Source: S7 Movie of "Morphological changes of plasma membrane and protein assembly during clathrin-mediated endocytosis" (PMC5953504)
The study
The authors use high-speed atomic force microscopy (AFM), in other experiments combined with confocal fluorescence, to film the surface of living COS-7 cells (monkey kidney, fibroblast-like) and follow membrane pits during clathrin-mediated endocytosis.

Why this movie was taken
It is one of a set testing actin inhibitors. Jasplakinolide ("jasp", 1 µM in the medium) blocks actin depolymerization and stabilizes the cortical actin network. Left panel: before addition; right panel: after addition. The time between addition and imaging is not given, nor whether both panels show the same area. Both are greyscale AFM images with no fluorescence channel; brighter is presumably higher, though this is not stated. The paper notes that the cortical actin network under the membrane can show in AFM images, depending on scanning settings, and that tip skipping can affect one or two scan lines. Images every 10 s, at 28 °C; each image 6.0 × 4.5 µm. No clock is printed.

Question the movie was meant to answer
Does jasplakinolide change the membrane pits, in their number, how long they stay open, or how they close?

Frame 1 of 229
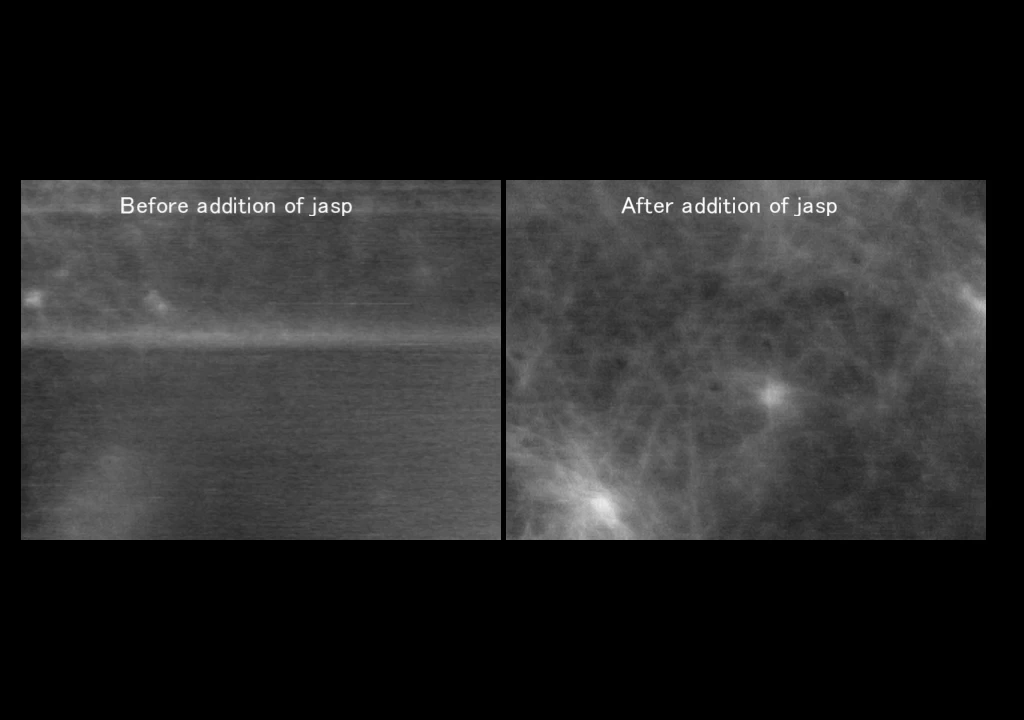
A COS-7 cell's plasma membrane lies on a thin cortex of crosslinked actin filaments, and clathrin-mediated endocytosis must work through both. Clathrin and its adaptors bend the membrane into a pit, dynamin cuts the neck, and branched actin assembled by Arp2/3 is known to help pits deepen and close, more so when membrane tension is high. That actin normally turns over within tens of seconds, recycling its monomers. Jasplakinolide blocks disassembly, so the test is whether pits still form, stay open and close normally when the filaments cannot turn over.

Before the drug, this first image shows two small raised spots and a broad, low swelling, but a scanning disturbance crosses it and could hide both a filament mesh and pits, so its smoothness says little about the cell. After the drug, a fibrous mesh shows through the membrane, with filaments radiating from bright, presumably raised foci like asters. This is probably cortical actin. Jasplakinolide promotes actin polymerization as well as stabilizing filaments (PMC6611809), but whether it made these asters cannot be told from one image. A few small, compact dark spots among the filaments, left of, beside and above the central focus and at upper right, could be pits or merely gaps in the mesh; only their opening and closing over time will tell.

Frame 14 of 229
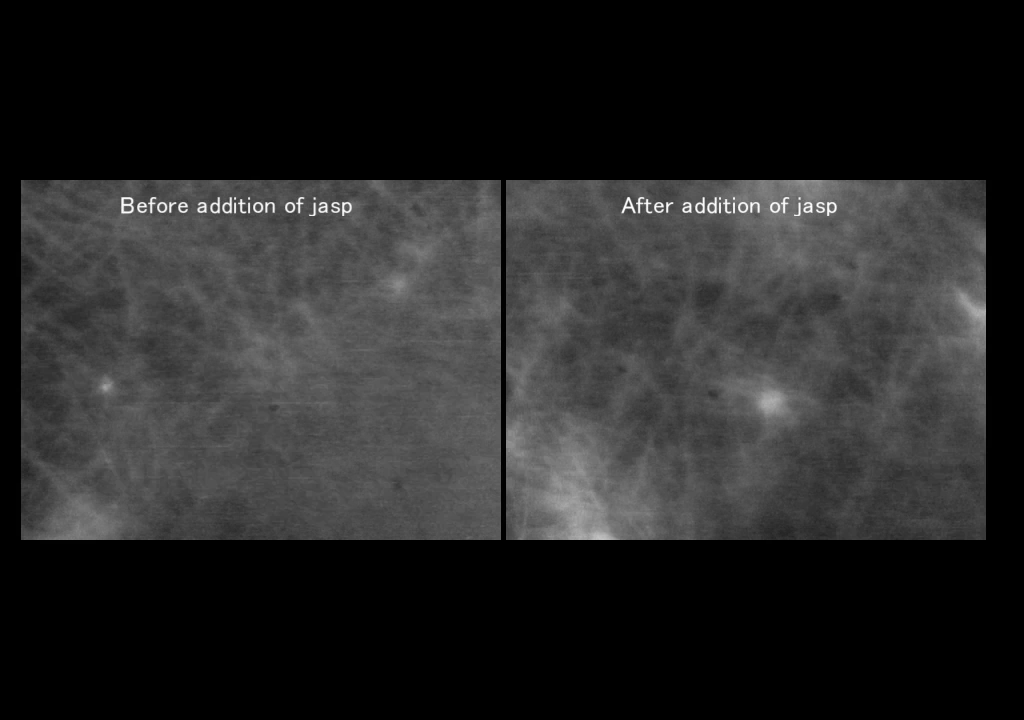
After the drug, at least one pit closes with a swelling. A dark spot at the edge of the aster, clearest at 20 s, is replaced in the very next image by a bright raised spot, which peaks at 40 s and subsides by 80 s. This is probably membrane pushed over the closing pit, a bulge that in COS-7 cells without this drug depends on N-WASP and Arp2/3 (PMC10393992). If so, filaments already present, or some residual assembly, suffice here. A second pit, above the central focus, deepens until 60 s and is lost by 70 s with no clear swelling. Three other compact openings simply stay: one left of the focus, one beside it and one at upper right.

The untreated cortex also shows a mesh, which rearranges within tens of seconds. This cell opens a pit at its upper right by 70 s and another near its lower right by about 100 s, while a small raised spot at its left grows from 70 s and is fading by 130 s, with no clear pit seen beforehand. The treated central focus hardly moves, consistent with stabilized actin, but the lower aster shifts outward, so the cortex is not frozen.

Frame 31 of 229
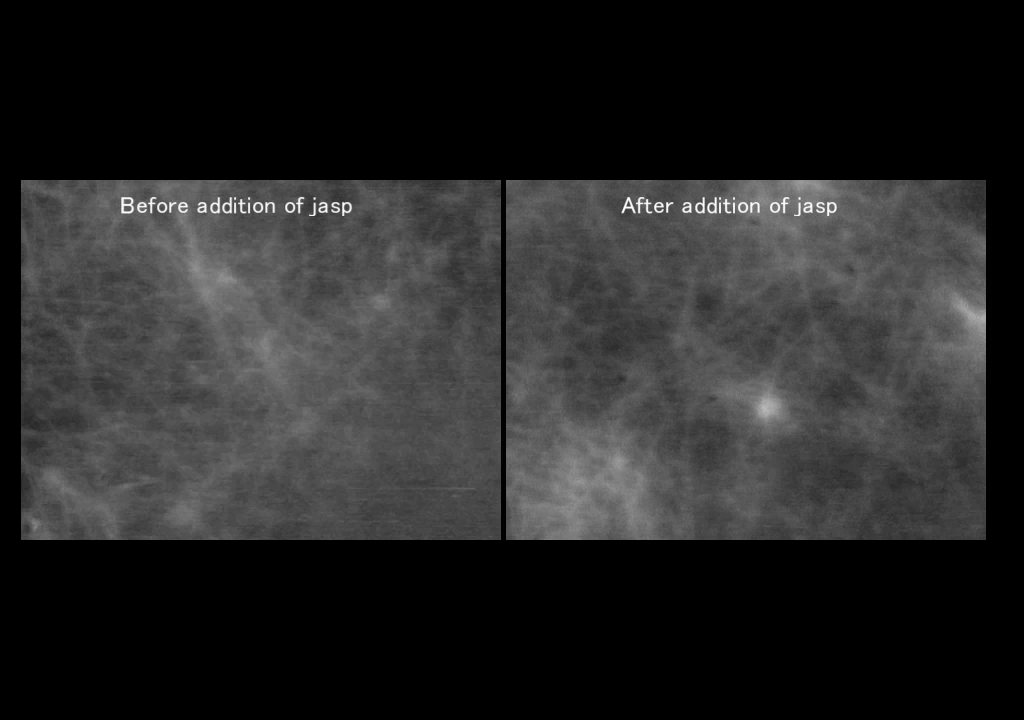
The untreated cell completes the closing step twice. A pit near its lower right, open since about 100 s, gains a raised flank at 200 s, is covered by a bright swelling at 210 s and is level again by 230 s. Another at upper right is covered at 140-150 s, and its swelling has faded by about 210 s. These probably are the actin-supported bulges that cover closing pits.

In the treated cell, by contrast, the openings left of the central focus and at upper right stay open and in place, now for 300 s. The one beside the focus persists until about 200 s and then becomes faint. A further small pit, about 1 µm to the right of the focus, is open only at 170-180 s and is gone by 190 s with no swelling caught, so some pits still turn over. Slow filament turnover may be delaying closure of the lasting openings, but stable gaps in the mesh could look similar.

The untreated cortex dissolves one raised patch and gathers a long ridge, probably bundled actin, within a minute or so. The treated lower aster also moves into view, then settles and flattens while the central focus stays put; myosin could still be pulling stabilized filaments.

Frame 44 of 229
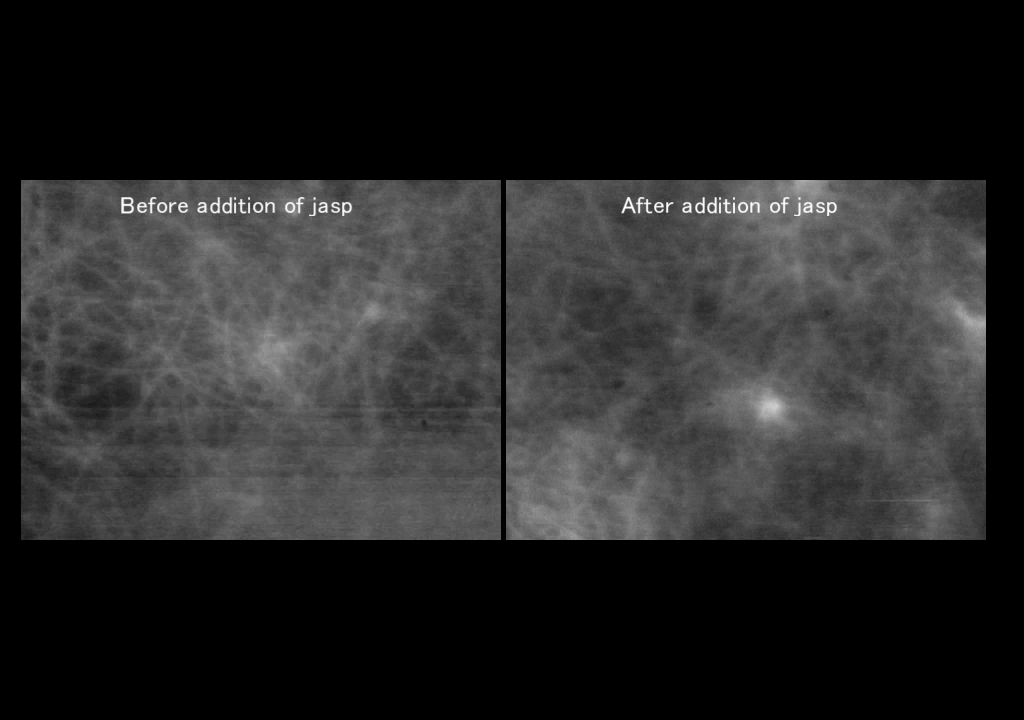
The untreated cell opens a new pit, which supports continuing endocytosis. A dark spot right of centre, faint from 310 s, is most distinct near 390 s and still open at 430 s, so untreated pits too can last over 100 s. In the treated cell, the openings left of the focus and at upper right have by now lasted the whole 430 s, longer than that. A third compact opening, above and right of the focus, becomes measurable from about 360-400 s, so the treated membrane can still form new ones. The one beside the focus has faded almost to nothing, with no swelling.

The untreated ridge disperses within about 90 s, consistent with rapid actin turnover, while the treated focus stays put. Filaments then radiate from a raised centre in the untreated cortex, so asters are not specific to the drug; their sudden sharpness in a single image may reflect a change in tip force. The treated cortex still raises a patch at lower right from about 360 s, which spreads and is almost gone by 430 s; no pit is seen there beforehand.

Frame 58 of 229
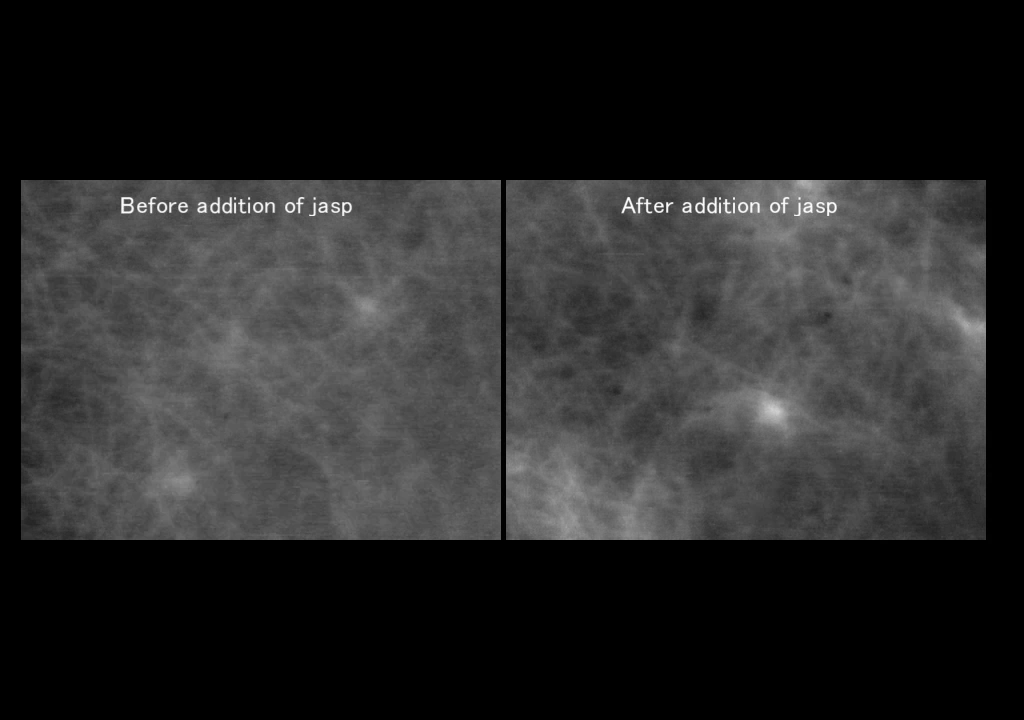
The untreated cell loses its pit right of centre between 450 and 460 s, after about 140 s, with no swelling caught. The surrounding mesh is still sharp at 460 s, so this is probably a real closure rather than blurring. In COS-7 cells most closures show a bulge, but about 10% do not (PMC10393992).

Jasplakinolide does not abolish pit opening and closing. In the treated cell, a dark spot at upper left, probably a pit, appears by about 470 s, is clearest at 500-530 s and is gone by 550 s, again with no swelling. The openings left of the focus and at upper right have now lasted the whole 570 s, about four times the untreated pit, and the one above and right of the focus becomes more distinct.

The untreated cortex keeps remodelling: its centre flattens, partly regathers near 550 s, and a broad patch rises at lower left within about 20 s, probably local actin assembly or contraction. The treated focus gains an arched ridge on its left, perhaps stabilized filaments being rearranged or bundled. Focus and openings have shifted together by about 0.25 µm, so either the cortex glides as one sheet or the view drifts slowly.

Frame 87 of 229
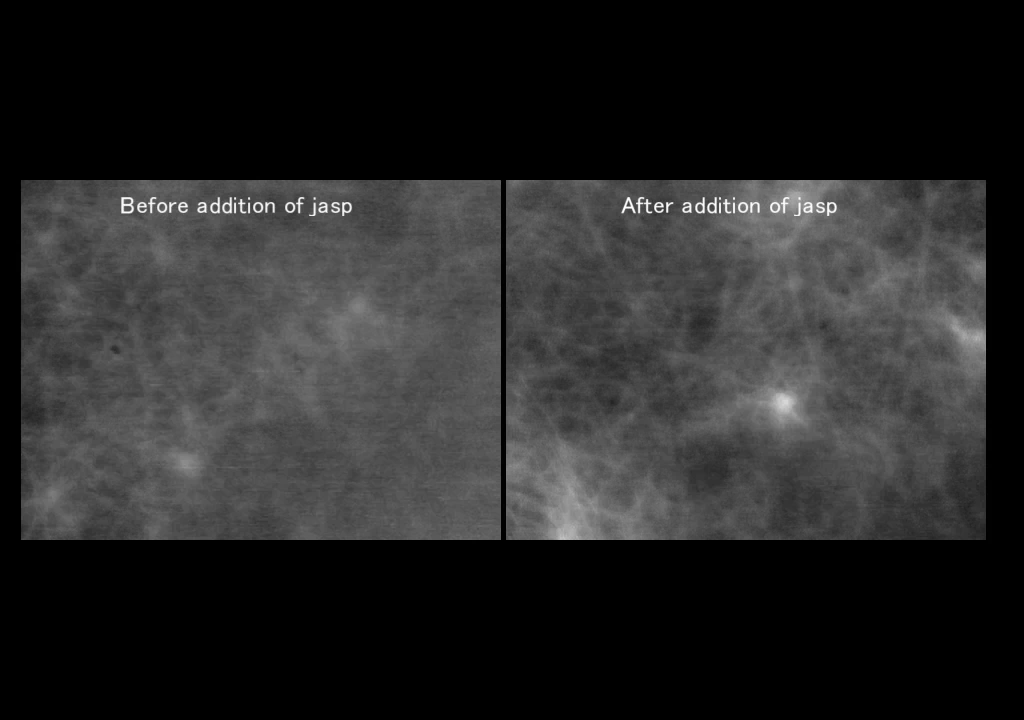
The untreated cell completes two rapid endocytic cycles. A pit beside its upper-right actin patch opens by 600 s, has a raised flank at 610 s, is a small raised spot at 630 s and is gone by 640 s. Left of centre, a pit open from about 750 s is covered by a bright swelling at 800-840 s and is gone by 860 s. Both probably reflect branched actin pushing the membrane over the closing pit. Another pit, further left, opens by about 800 s and is distinct at 860 s.

The treated cell also closes a pit with a swelling: a small opening at its left, dark at 600-650 s, is a bright raised spot at the same place at 670-690 s and is then gone. Yet the openings left of the focus and at upper right have lasted the whole 860 s, the one above and right of the focus about 450 s, and a fourth, near the top edge, since about 300 s. Stalled pits or stable gaps fit these better than ordinary turnover.

The untreated lower-left patch disperses and regathers repeatedly, consistent with fast actin turnover. The treated focus persists, although its peak shifts about 0.4 µm relative to the openings as filaments gather on its upper side and its arched ridge fades.

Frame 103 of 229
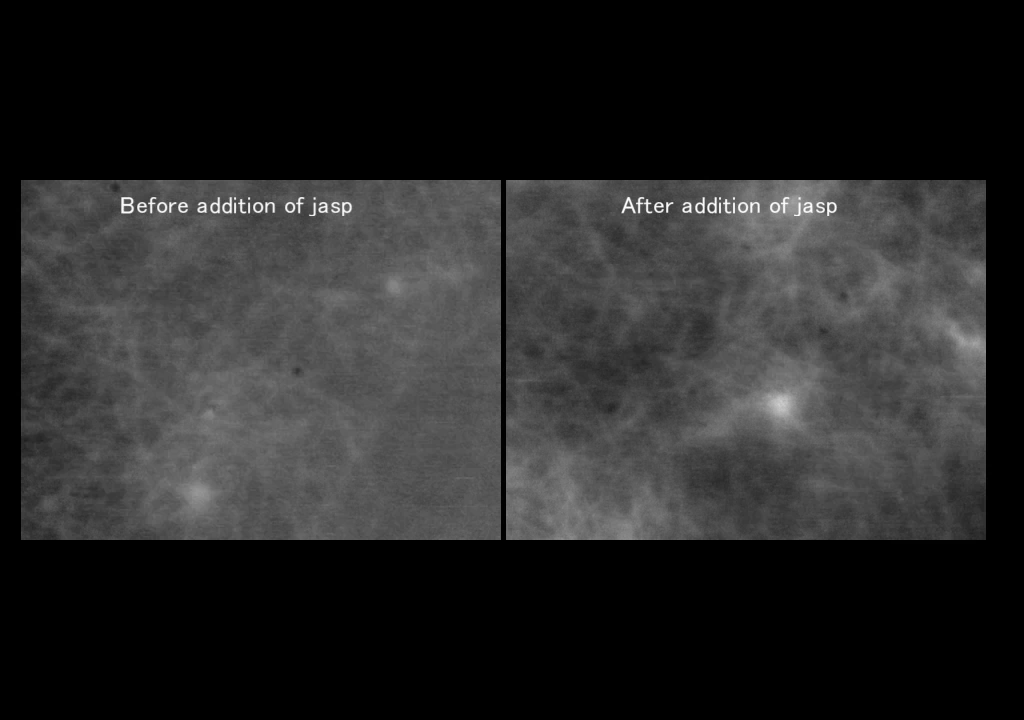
The untreated cell finishes two more pits in quick succession, both with a swelling. Its far-left pit gains a raised flank at 870 s, is a raised spot by 880 s and is nearly gone by 910 s. Near the centre, two openings side by side are clear at 890 s; a raised rim surrounds one of them at 900 s, a bright swelling with a dark edge covers them at 910 s, and this shrinks and is gone by 970 s. The closing thus takes 10-20 s, fitting a burst of branched actin around the pit. An opening is back at almost the same place by 980 s, so this may be an endocytic hotspot, or the first closure was incomplete. Another pit opens at the top edge by about 980 s.

The treated cell shows no comparable pit cycle here. Its openings left of the focus and at upper right have now lasted all 1,020 s, and those above and right of the focus and near the top edge also persist, none with a swelling.

The untreated raised patches shift by roughly 0.4 µm. The treated focus now moves only with the slow common shift of the field, while the lower-left aster fades, so parts of the cortex still rearrange.

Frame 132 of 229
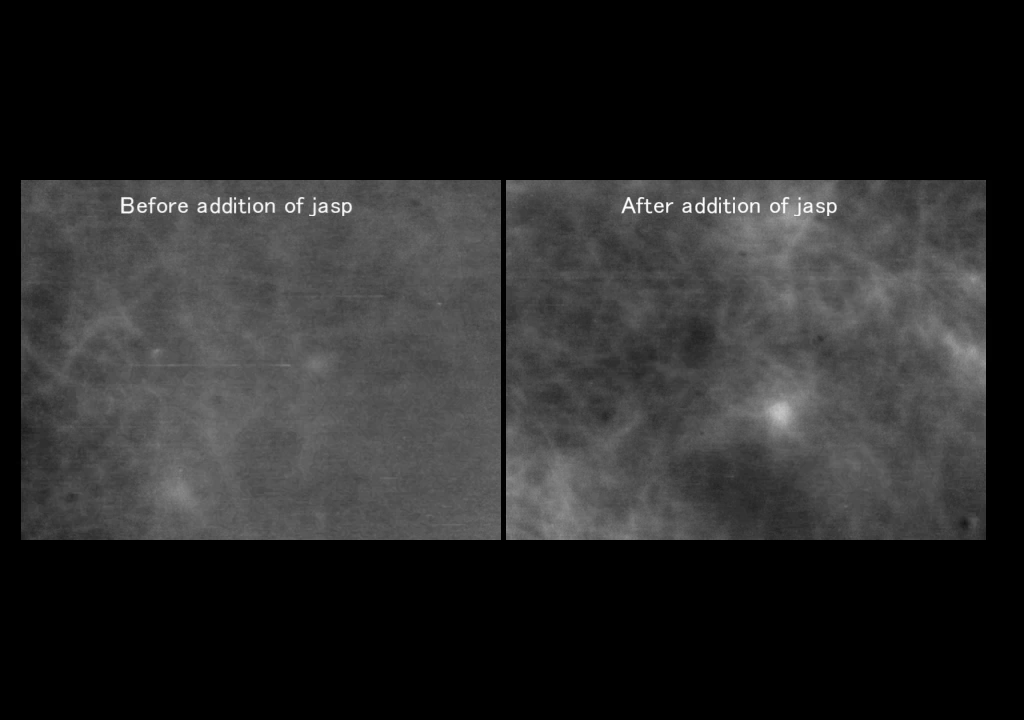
The untreated cell keeps cycling pits, and nearly every loss shows a swelling. The central opening becomes a small raised spot at 1,050 s and is gone at 1,060 s; the top-edge pit does the same at 1,050-1,060 s. A pit left of the star-shaped patch, open from about 1,100 s, is replaced by a raised spot at 1,190-1,200 s. Beside the lower-left actin patch, a pit open from about 1,150 s is covered at 1,250 s by a bright swelling, which with the patch makes a double peak, and is lost by 1,290 s. All fit branched actin covering closing pits.

The treated cell does much less. A dark spot with a raised flank appears at its lower right at 1,300 s, the first new opening for several minutes. Its openings left of the focus, at upper right, above and right of the focus and near the top edge all persist, the first two since the start, far beyond every untreated pit followed here.

The untreated upper-right patch fades as a star-shaped one gathers nearer the centre within about 20 s, then flattens; the lower-left patch barely moves meanwhile, so this is probably local actin and myosin remodelling. The treated focus keeps its place among the openings.

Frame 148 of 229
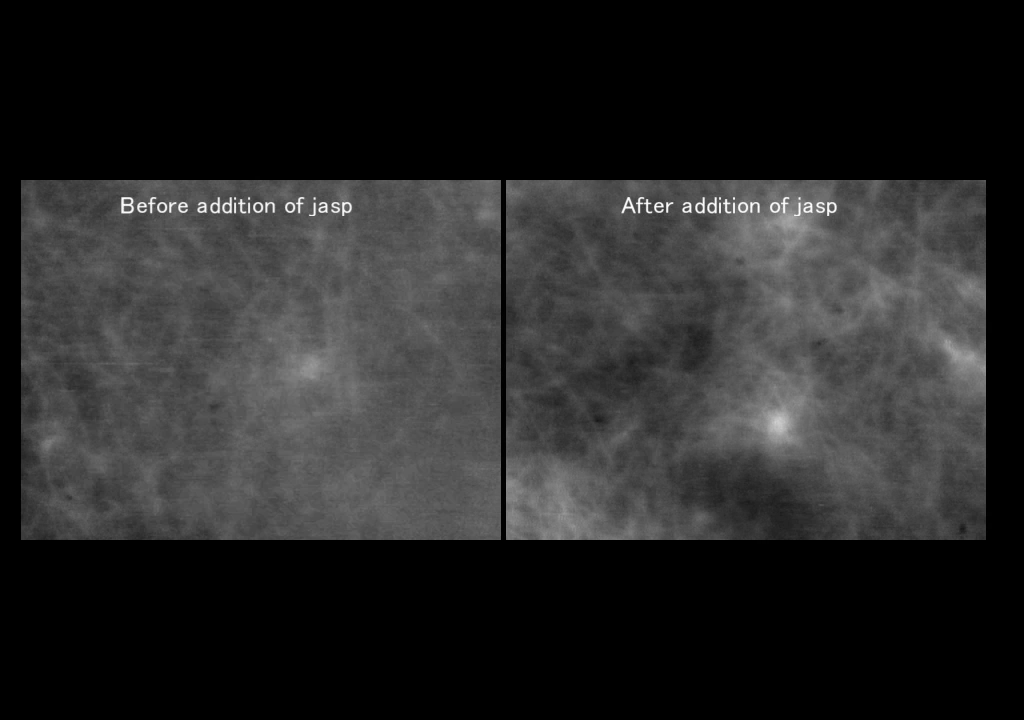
The untreated cell again carries a pit from opening to swelling. At its far left edge, a dark opening seen at 1,390 s has a raised rim by 1,410-1,420 s, is covered by a bright swelling at 1,430 s and is subsiding by 1,470 s. The change from pit to swelling within about 10 s fits a burst of branched actin pushing membrane over the closing pit. A pit at the lower left, opened about 1,300 s, gains a raised surround from 1,350 s yet is still dark at 1,470 s, so a raised surround does not always mean prompt closure. A new pit has opened left of centre.

In the treated cell, the long-standing upper-right opening gains a raised flank in a single image at 1,420 s and remains dark afterwards. The lower-right spot opens and disappears repeatedly, about every 50 s, at the image edge, and is dark again at 1,470 s. The openings left of the focus, above and right of it and near the top edge remain, the left one for the whole 1,470 s. Stabilized actin may thus permit some membrane rise but hinder completion at particular sites.

The untreated lower-left actin patch disperses by about 1,380 s, while the treated focus persists.

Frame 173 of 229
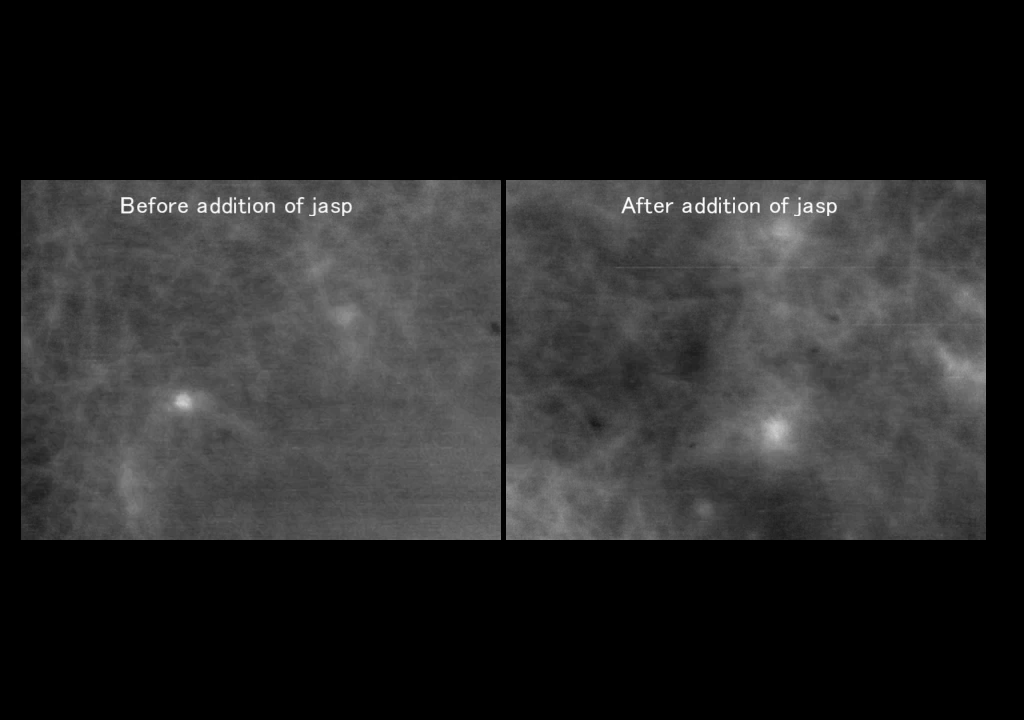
The untreated cell closes four pits, each followed by a raised spot at its own site. Left of centre, the opening is covered at 1,490-1,510 s. Lower, near the centre, a pit open at 1,530-1,560 s is a raised spot at 1,570-1,590 s. At lower left, one open at 1,620-1,640 s with a raised flank is covered by 1,650 s. Left of centre again, a pit distinct at 1,640-1,680 s is covered at 1,690 s by a bright mound, which then grows, sends out long arms and shifts about 0.2 µm to one side. Branched actin probably closes these pits; in the last case its swelling may have merged with or seeded a cortical aster. A fifth pit opens at the right edge.

The treated cell loses its lower-right opening by 1,480 s. A small opening beside the focus becomes visible again, at the place the early one would have reached by moving with its neighbours, so the site was probably retained. The openings left of the focus and at upper right have now lasted all 1,720 s, still without a covering swelling. Jasplakinolide thus seems to permit some turnover while several sites persist.

The untreated central patch shifts or reforms about 0.65 µm away within 20 s; the treated focus only follows the slow shift of the field.

